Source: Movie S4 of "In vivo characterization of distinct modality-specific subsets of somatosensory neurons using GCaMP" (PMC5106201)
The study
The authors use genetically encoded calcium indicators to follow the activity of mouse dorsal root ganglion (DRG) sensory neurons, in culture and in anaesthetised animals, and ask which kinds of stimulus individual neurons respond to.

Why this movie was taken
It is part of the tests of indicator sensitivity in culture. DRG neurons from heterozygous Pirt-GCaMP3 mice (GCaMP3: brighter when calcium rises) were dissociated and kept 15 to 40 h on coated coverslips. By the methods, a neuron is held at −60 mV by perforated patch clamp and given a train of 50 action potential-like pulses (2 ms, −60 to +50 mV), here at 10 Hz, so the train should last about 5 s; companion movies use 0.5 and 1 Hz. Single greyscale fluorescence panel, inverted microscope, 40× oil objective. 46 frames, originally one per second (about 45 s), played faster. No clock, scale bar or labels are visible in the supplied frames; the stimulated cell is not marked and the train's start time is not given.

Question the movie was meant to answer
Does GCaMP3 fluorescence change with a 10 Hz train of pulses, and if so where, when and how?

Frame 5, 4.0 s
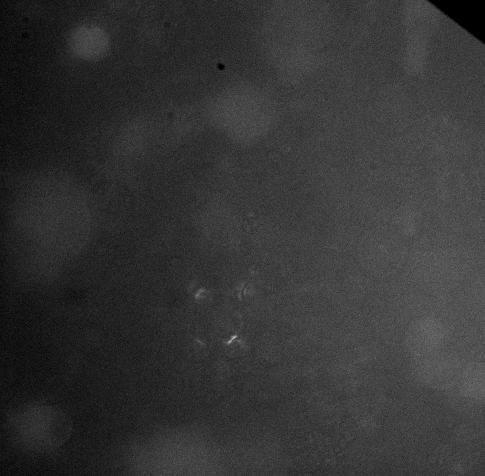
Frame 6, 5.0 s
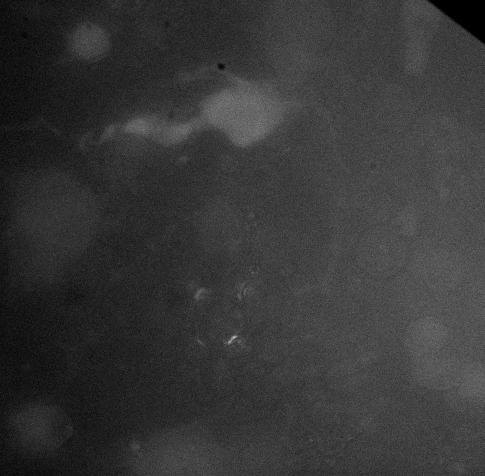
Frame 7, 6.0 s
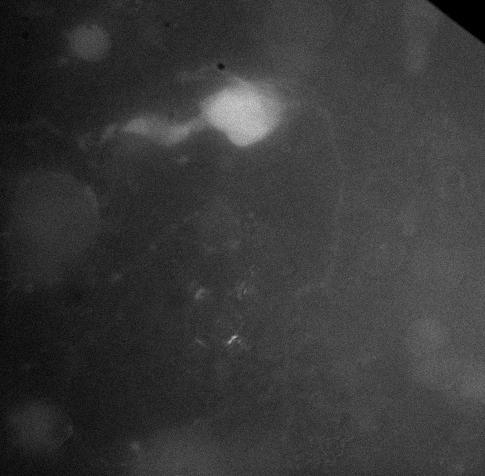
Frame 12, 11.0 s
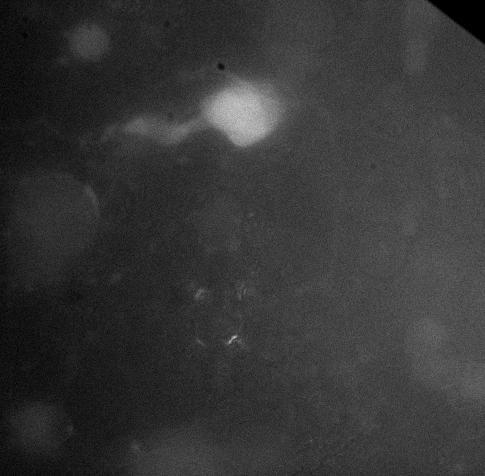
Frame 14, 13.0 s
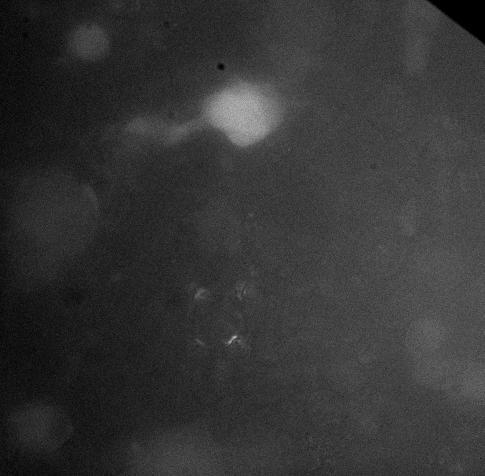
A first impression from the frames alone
A rim segment on a silent neighbour fills late and empties late, unlike the thin neurites that reach it. Seen: the beaded process and long fibre are lit by 5 s, but this rim stretch is inconspicuous then, becomes clear at 6-7 s, stays strong to 10 s and is still traceable at 13-14 s, when the thin strands have almost gone. Its timing lies between thin neurite and soma. Inference: simplest is a flattened, swollen neurite or growth cone-like ending of the active cell pressed against the neighbour, with more volume per membrane or its own stores. A less ordinary option is a local submembrane calcium rise in the neighbour itself, driven by transmitter, ATP or potassium released from the wrapping neurites and too small to spread through its soma. Dissociated sensory neurons are known to release transmitter from somata and neurites, so this is possible but unproven here.

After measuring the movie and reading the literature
Slow calcium patch beside a quiet sensory neuron
In one cultured sensory neuron driven with electrical pulses, a short thick strip at the edge of a quiet neighbouring cell lights up about half a second later and fades about one to two seconds later than most of the thin fibres around it; it is most likely a swollen piece of the driven cell's own fibre, but no test here shows which cell it belongs to.

Which cell the strip belongs to is untested, and everything here comes from one strip in one culture.

What is seen is firm. When the clamped neuron in Movie S4 is driven at 10 Hz, its soma, process and many fine neurites brighten. One short thick strip on the edge of a large neighbouring soma is at 12% of its peak in frame 6, when the thin neurites on the two outlines are at 32-44%. It reaches half-height later than 15 of 15 other regions and falls later than 14 of 15, the soma being the exception. In frames 13-16 it stands at +7.5 counts where 181 placebo positions never exceed 1.0. The reader's timing needs one correction: the fall lies between neurite and soma, but the rise is later than both.

The strip is less special than it looked. In an unbiased scan of lit segments, a blob on a second soma's outline rises about as late, though it falls normally, and two segments fall nearly as late; only the strip does both, 1 of 15. Three of seven thin bins beside it are too noisy to separate at frame 6.

Movies S3 and S2 show the same cell. At 1 Hz the strip appears again and builds over many seconds, 0.34 counts early against 1.23 later. At 0.5 Hz it is barely there. Movie S1, another culture with single pulses, shows no such edge but is not an equivalent test.

The likeliest cause, at 0.78, is a swollen stretch of the driven cell's own neurite. It lies on a longer neurite-like outline, a second soma has a similar outline with beads between the two, and a 1 s low-pass of the neurite signal reproduces the 10 Hz trace. Against it, the spots leading from the process tip fade into placebo level before they reach the strip, a broader process fills faster, and the same filter fits less well at 1 Hz. The mechanism cannot be settled at one frame per second.

A calcium rise in the neighbour's own edge remains possible, at about 10%. Its interior does not differ from placebo areas, so such a rise would have to stay confined for about ten seconds.

The paper has no matching text, and Fig. 1D crops the strip out. The nearest work I opened reports seconds-long, frequency-dependent calcium in cultured sensory neurites. What is left is one example of a neurite-like outline with a slow stretch at a cell contact; a dye fill would show whose it is.

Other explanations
1. Local submembrane calcium rise in the neighbour, driven by transmitter, ATP or K+ from the apposed neurite. For: rises later than the soma and 15 of 15 regions; thick-strip signal at frame 6 (0.7-2.2 counts) no larger than the thin arc (0.6-3.7), so its extra part starts later; the other late-rising spot is also on a soma outline. Against: interior within placebo range (S3 +0.07+-0.03); the patch stays confined for about 10 s; it lies on a neurite-like contour. About 0.10-0.12, not excluded.
2. Spikes at first fail to invade this branch. For: low frame 6, and at 1 Hz 0.34+-0.08 early against 1.23 later. Against: most of the thin arc is at full level by frame 7. A mechanism within the best explanation; about 0.15.
3. Optical copy of the bright soma at the neighbour's edge. Against: falls at 13.8, soma 19.6; rises later. <0.02.
4. Drift, clipping, duplicate frames: none found. <0.02.
5. Indicator non-linearity alone: delays the rise but should shorten the fall. About 0.03.
6. Satellite glia: the indicator is driven from Pirt, a sensory-neuron gene (established knowledge). <0.03.

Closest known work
Nearest: PMC4583387 (opened, passages): cultured pig DRG neurites, Fluo-8; calcium grows with stimulus frequency (half-maximum about 3 Hz) and decays bi-exponentially, fast constant about 1.6 s, across 94 neurites. Same: seconds-long spike-evoked neurite signals. Differs: one region per neurite; no swelling compared with shaft and no contact with another soma in the passages read. What is left as new: one strip at a soma edge that lags its own outline.
PMC7928449 (opened, passages): dissociated adult mouse DRG neurons with GCaMP6s show correlated soma events blocked by glutamate antagonists, and synaptophysin at axon-soma contacts. Makes rival 1 possible; differs in age (2-11 days, here 15-40 h) and in being whole-soma events.
PMC3699553 (opened, passages): in 24 h rat DRG cultures, depolarised somata release glutamate and neurons respond to it with calcium. Supports the possibility of rival 1 at this culture age; no edge-confined signal in the passages read.
PMC7685170 (abstract opening only): slow presynaptic calcium after trains at mossy fibre terminals; a lead.

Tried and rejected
Rejected: optical copy of the soma; drift, clipping, duplicates; whole-neighbour activation; chance patch; volume alone.
Withdrawn after checking: that the rim is later than every lit part (true of 15 of 15 hand-drawn regions, not of the scan); that a continuous chain of spots joins process tip and strip; that a 1 s linear filter is ruled out outright at 1 Hz (best tau 4 s, modest difference); that the strip stays full for two frames AFTER the tip has dropped. In fact, in the two frames when the tip is at 0.21, the rim is at 0.80 and 0.70, single-frame noise about 0.2. Its 1 Hz rise tau (25 s) ran to the fit's upper limit (60 s), so only a lower bound of about 9 s holds; slow 1 Hz build-up is not unique either (punctum 4.2 s, soma 5.9 s).
Not usable: dF/F of the rim (neighbour's own glow), timing in S2.

